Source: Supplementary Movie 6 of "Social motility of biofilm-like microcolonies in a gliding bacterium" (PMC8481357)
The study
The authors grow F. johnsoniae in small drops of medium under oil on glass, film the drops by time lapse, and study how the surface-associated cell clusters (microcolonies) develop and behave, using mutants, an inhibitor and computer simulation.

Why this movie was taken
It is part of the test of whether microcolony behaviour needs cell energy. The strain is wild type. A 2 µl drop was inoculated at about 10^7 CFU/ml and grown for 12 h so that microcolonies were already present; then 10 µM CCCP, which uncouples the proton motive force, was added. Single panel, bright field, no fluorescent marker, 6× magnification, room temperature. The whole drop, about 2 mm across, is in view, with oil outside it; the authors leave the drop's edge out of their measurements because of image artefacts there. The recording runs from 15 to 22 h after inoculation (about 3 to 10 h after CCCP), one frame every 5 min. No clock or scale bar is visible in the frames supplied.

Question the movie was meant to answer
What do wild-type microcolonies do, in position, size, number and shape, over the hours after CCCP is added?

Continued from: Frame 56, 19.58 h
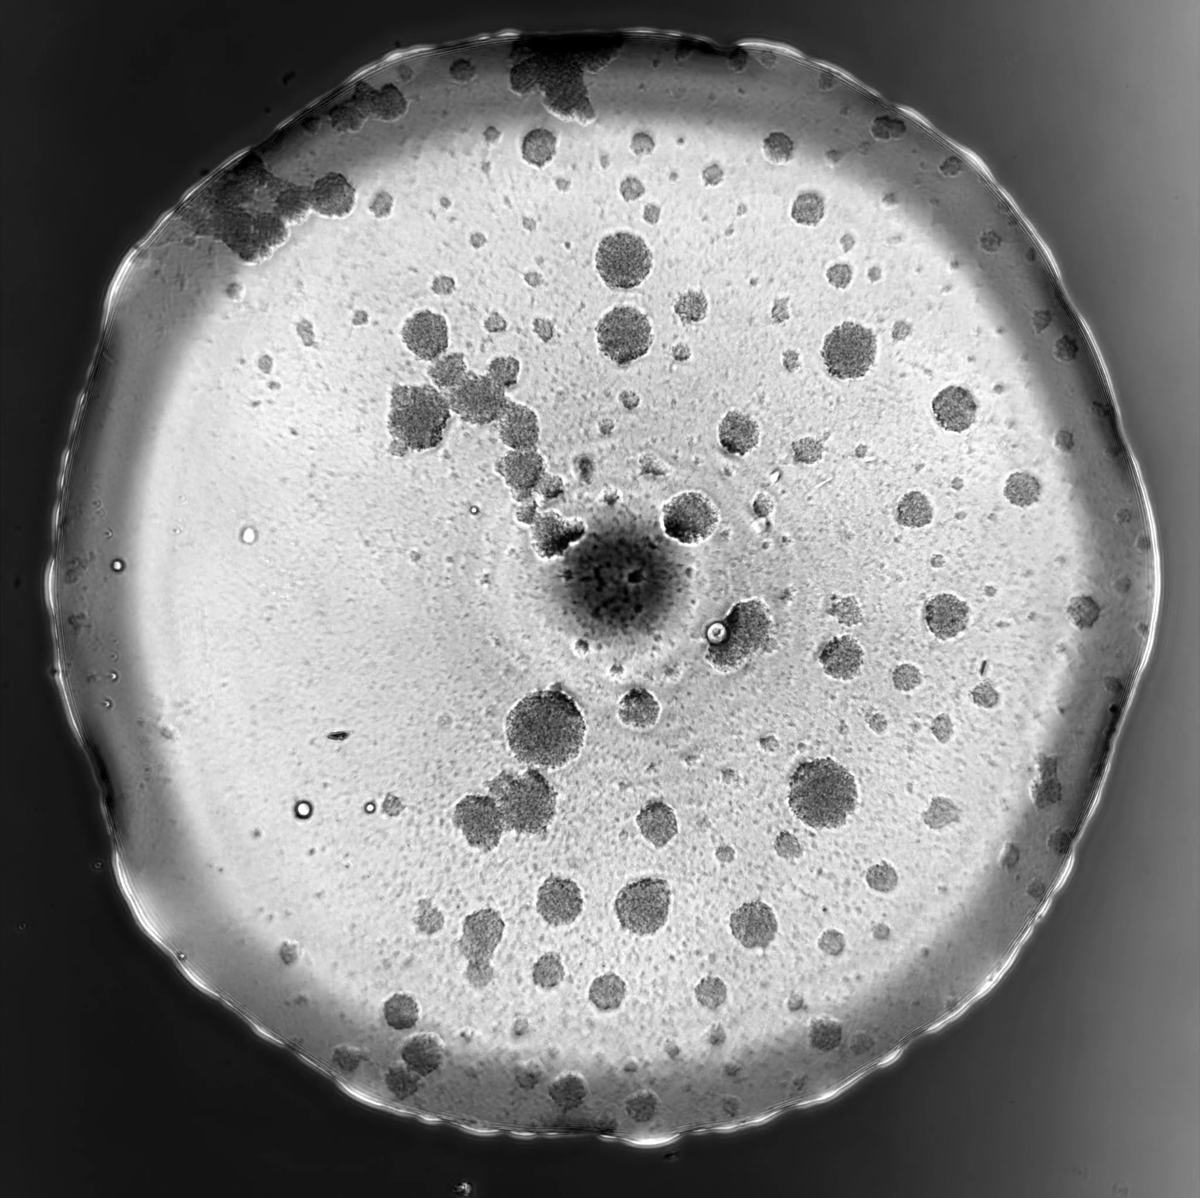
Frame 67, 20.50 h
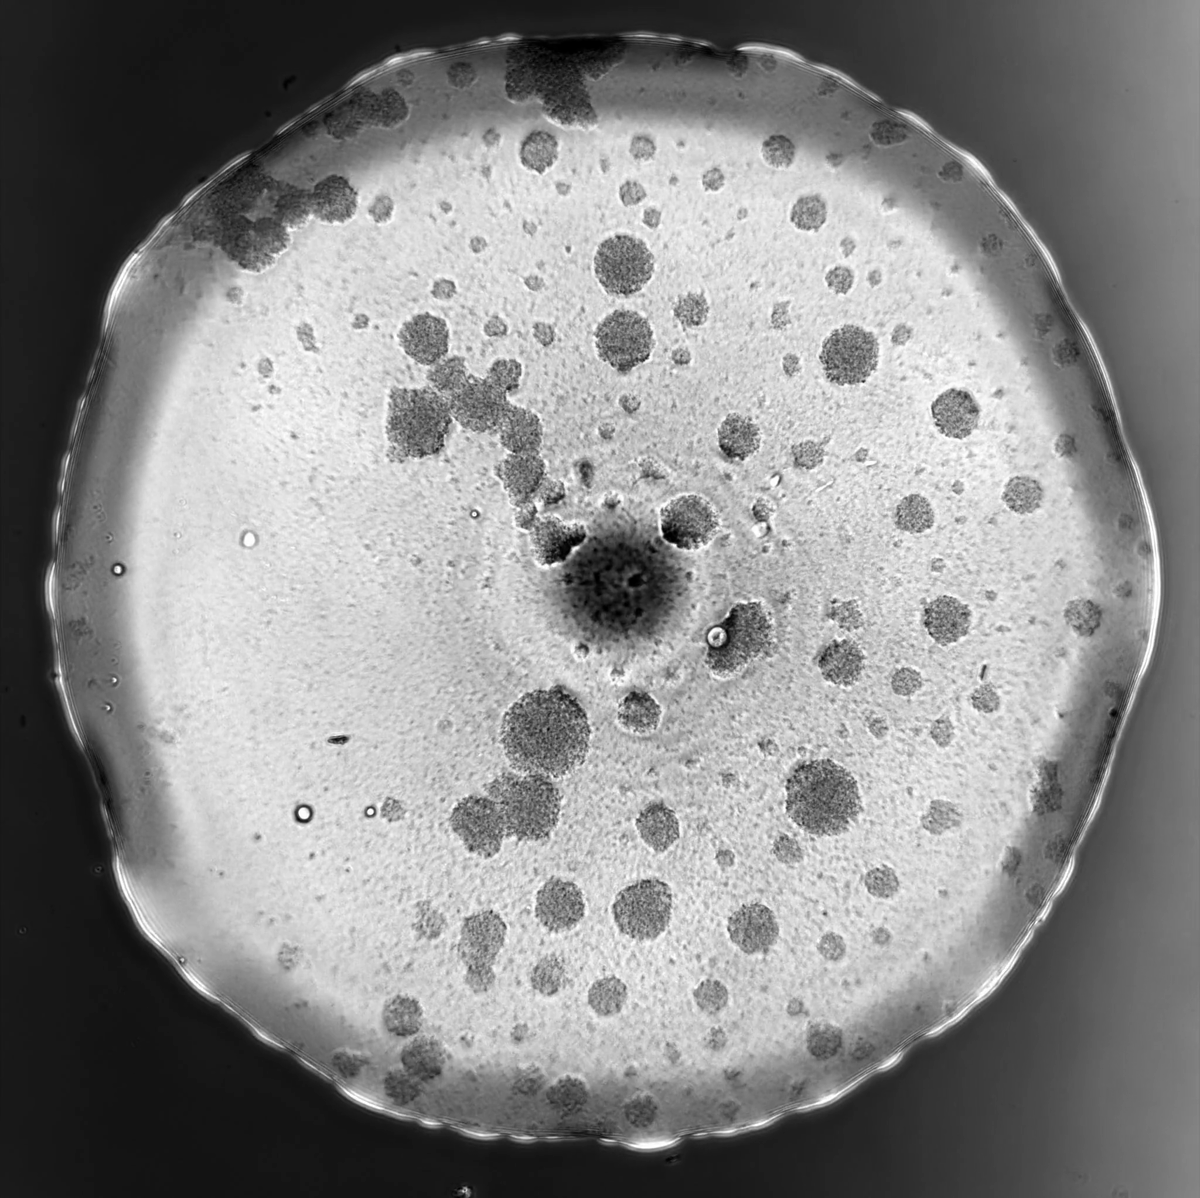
The microcolonies are slowly spreading where they sit, and the widening seen in the last note continues at a faster rate. The biggest, just below the centre, goes gradually from about 135 to 152 µm across (taking the drop as 2 mm wide), nearly closing its gap to the lobed pair beneath. Clusters of all other sizes, down to about 30 µm, widen by roughly 5 to 12% in the same interval, so the loosening is shared by large and small mounds and is simply most visible in the largest. The inert droplets stay sharp, so a focus shift does not explain it. A few small clusters toward the lower rim already look frayed.

The spreading clusters also look paler and grainier, which suggests the same cells covering more glass. Weakening adhesion could probably let tall, packed mounds loosen and slump. Residual growth remains possible, but it would not readily explain the paler interiors.

The microcolonies still do not travel: their shift of under 10 µm is shared with the inert droplets. The notched pairs also stay unrounded, and the grain inside the clusters changes little from frame to frame, so they swell while keeping their internal arrangement.

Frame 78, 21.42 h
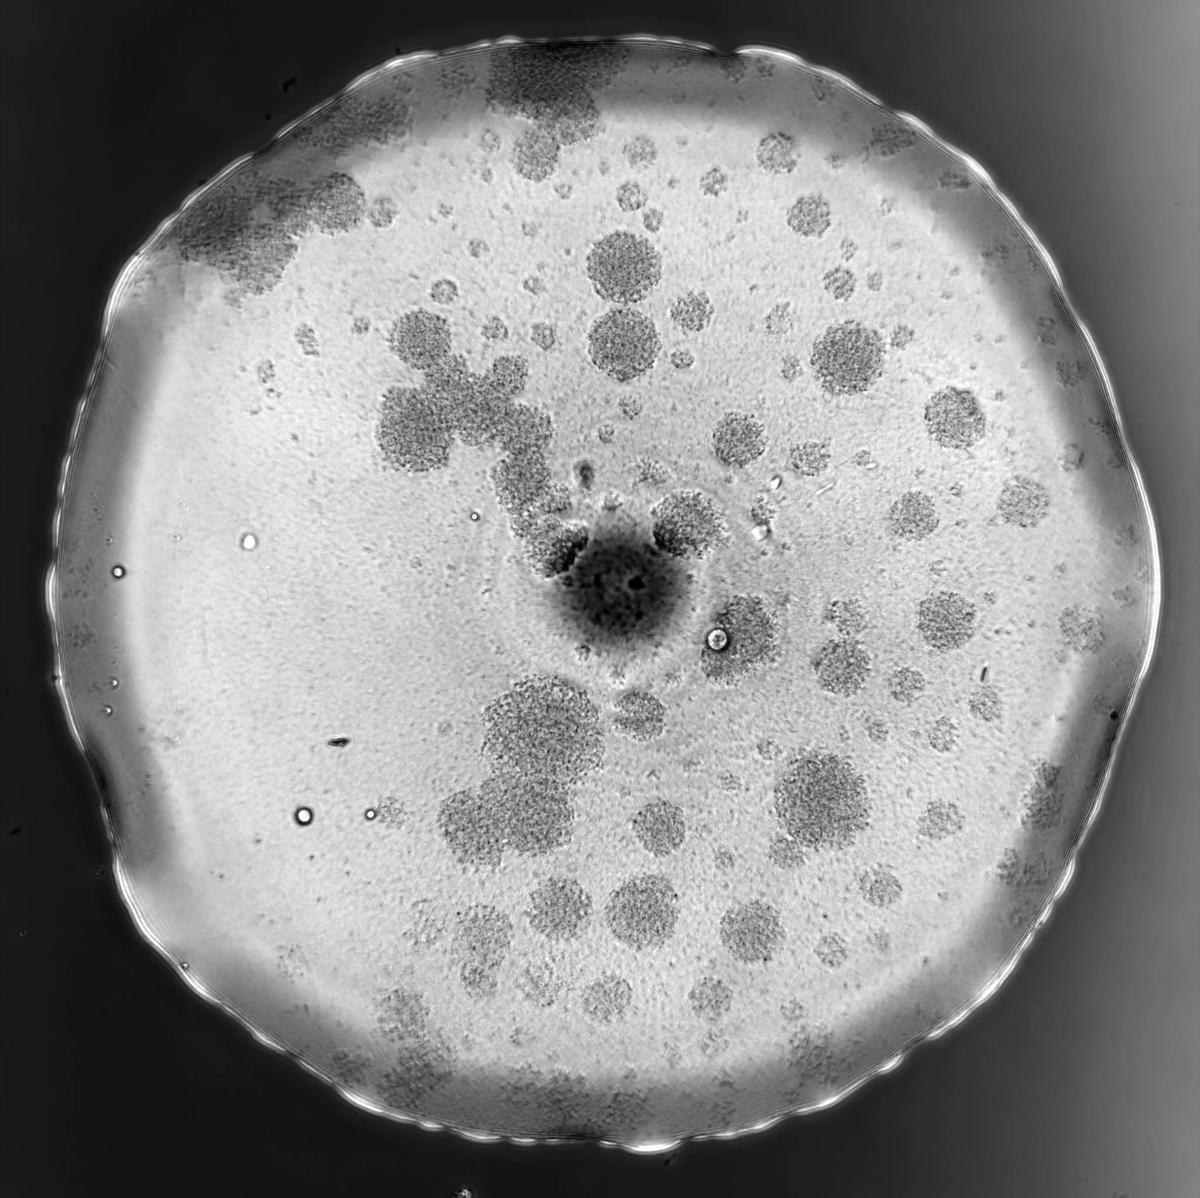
The microcolonies are now coming loose across the drop, and faster than before. The largest widens from about 155 to 210 µm (taking the drop as 2 mm wide), against only about 15 µm in the previous interval, while other clusters, large and small, gain roughly a fifth to a quarter. Their centres stay put as cells spread outward on all sides, so they are not travelling. Spreading closes gaps: the largest meets the lobed pair beneath, and the chain's lobes blur together, joining clusters without gliding toward one another.

Interiors become paler and rims break into separate grains, so packed cells are probably redistributing. The largest cluster's area rises about 80% in 55 minutes, too fast for growth to be likely under an uncoupler. Clusters near the lower rim fray most.

The spreading is still slow for this organism: the largest mound's edge advances about half a micrometre per minute, whereas single cells glide on glass at about 1.7 µm per second (PMC8986121). Much of the grain also keeps its place for five minutes at a time. Passive loosening as adhesion fails therefore looks more likely than full recovery of gliding. Weak or partial recovery as CCCP activity fades is not excluded, because single cells are not resolved well enough to decide.

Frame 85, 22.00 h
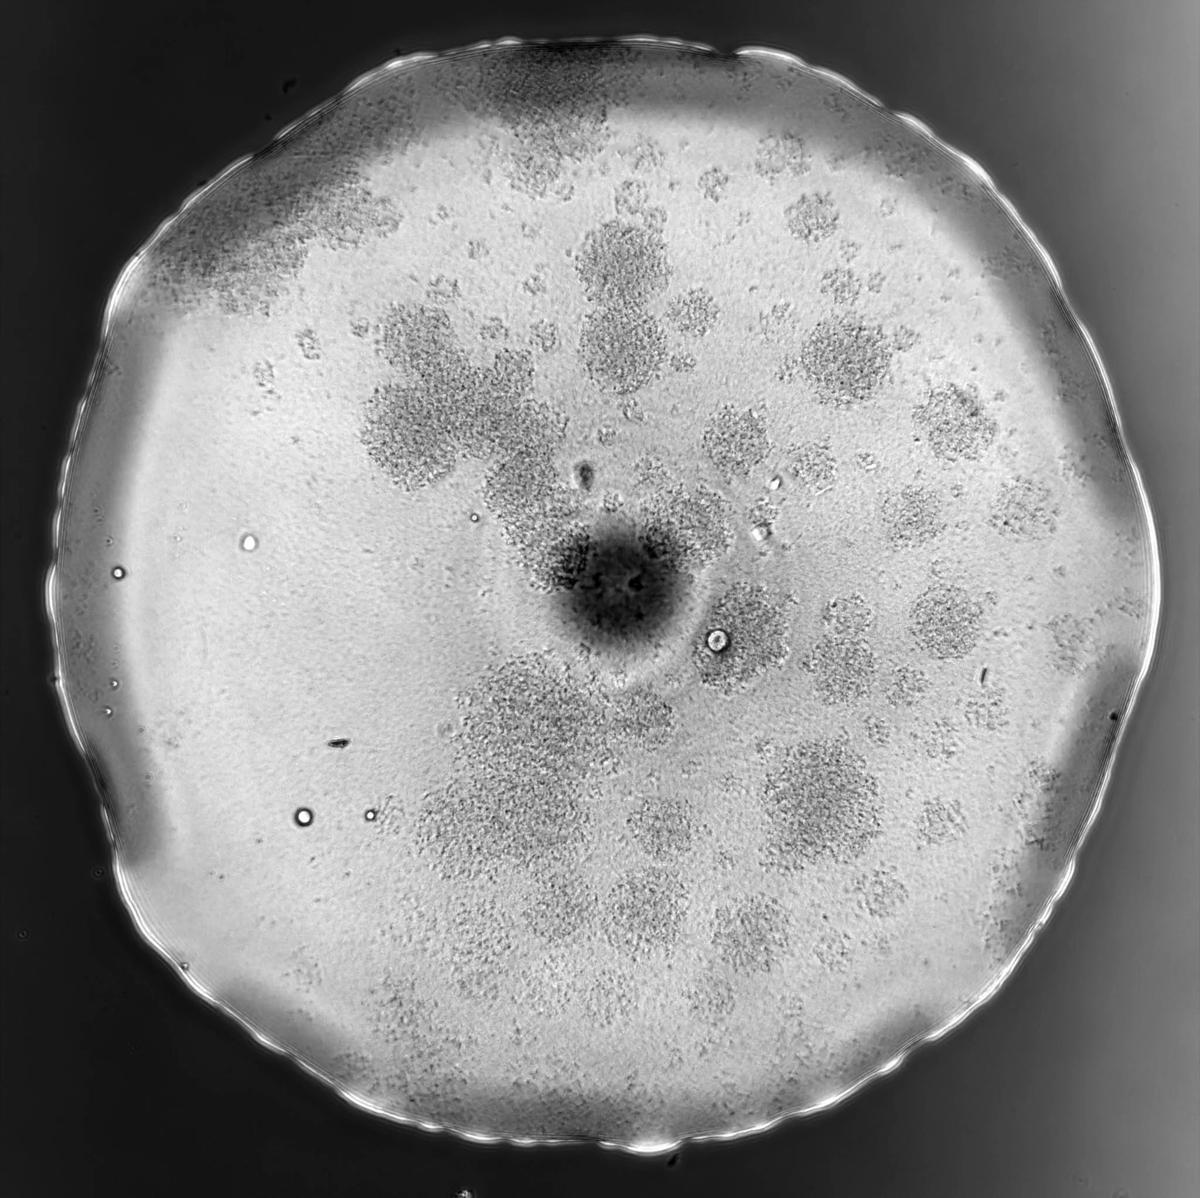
The microcolonies are now dispersing. Cells spread outward from nearly fixed centres and leave paler, loosely packed patches where compact mounds stood. Clusters toward the lower rim are furthest gone, and several become a diffuse scatter of cells. The largest widens from about 210 to 270 µm (taking the drop as 2 mm wide) and runs into the lobed pair beneath, while the stacked pair above the centre broadens until its margins join. Distinct microcolonies therefore become fewer through overlap and dissolution, without whole clusters travelling or rounding up. Those on the upper far side remain more recognisable, so loosening is uneven.

CCCP is not needed for this. In the authors' untreated wild-type drop, microcolonies that have stopped moving also pale, widen and fray where they sit, by about a third in diameter between 20 and 24 h, roughly two hours later than here. The adhesion or matrix holding the cells has probably failed, through starvation, ageing or a late dispersal programme, and CCCP may have brought it forward. In *Pseudomonas aeruginosa*, CCCP prevents starvation-induced dispersal (PMC3419228), so an energy-driven programme would fit less well if the force is still collapsed. CCCP may also have partitioned into the oil or lost potency, restoring some gliding. Uncoupling thus coincides with hours of arrest, but the late spreading says little about whether movement needs energy.

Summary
*Flavobacterium johnsoniae* glides when the proton motive force drives adhesins along the cell surface; cells gripping glass could thereby move whole microcolonies. CCCP should collapse that force, although this movie measures neither force nor single-cell gliding. From 15 to about 16 h, microcolonies tightened: margins smoothed, clusters of all sizes lost a tenth or slightly more of their diameter, and close neighbours joined. From about 16 to 18.5 h they were nearly arrested; remaining shifts were shared with inert droplets, touching clusters stayed unrounded, and the grain inside them became almost fixed. Adhesion evidently kept cells together without rearranging them.

Clusters of all sizes began widening around 19 h, clearly by 20.5 h, while holding their places. Spreading then accelerated across the drop; the largest grew from about 155 µm at 20.5 h to 270 µm at 22 h, taking the drop as 2 mm wide, while becoming paler and grainier. Packed cells were therefore probably redistributing. An untreated wild-type drop loosens in the same way about two hours later, so failing cohesion or programmed dispersal of ageing clusters is likelier than an effect peculiar to CCCP; some recovered gliding remains possible.

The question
After CCCP, microcolonies hardly change position at any time. Size, number and shape stay nearly constant from about 16 to 18.5 h, after slight tightening and a few short-range joins. The 16.83 and 17.75 h frames show this arrest best. All then widen (20.50 h), and by 22.00 h most are broad, ragged patches; distinct microcolonies become fewer through overlap and dissolution, without whole clusters travelling.

The movie answers what happens clearly, except near the excluded edge. It answers only partly whether behaviour needs cell energy. Companion movies help: clusters in apparently this same drop were moving before CCCP, and in an untreated drop they move about 20 µm per hour from 15 to 17 h, against about 3 and then 1 µm here. The untreated clusters slow to a few micrometres per hour by 20 h, so only the earlier arrest can be credited to CCCP. In the *fjoh_0352* drop given CCCP, clusters still moved well over 10 µm per hour until about 17 h, so the arrest is not equally prompt everywhere. Proton motive force is not read out.

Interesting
1. Loosening starts at about the same time in clusters of all sizes, and the untreated drop does the same later. A shared trigger such as nutrient or oxygen depletion could act on the whole drop, with CCCP bringing it forward. The timing is fairly certain, the cause speculative, and each condition is one drop. Vary oxygen, nutrients and CCCP dose, and image height by confocal microscopy.

2. Dispersing cells mostly stay near their original mound, and the sparse side remains largely bare at 22 h. The largest mound's edge advances only about half a micrometre per minute from 20.5 to 21.4 h, far below single-cell gliding speed (about 1.7 µm per second on glass, PMC8986121). I am moderately sure this is slow creep and not normal gliding. Track sparsely labelled cells with viability and membrane-potential dyes, and add fresh CCCP at 19 h. The *gldD* drop forms no visible microcolonies, so gliding would have to be blocked after clusters form.

3. Microcolonies tighten and their interiors come to rest only from 15 to about 17 h, hours after CCCP addition. Cells may keep some slow movement until energy runs down. Untreated clusters also shrink and quieten, more gradually, so I have low to moderate confidence in a CCCP effect. Repeat with solvent-only drops, focus stacks and labelled cells filmed from the moment of addition.

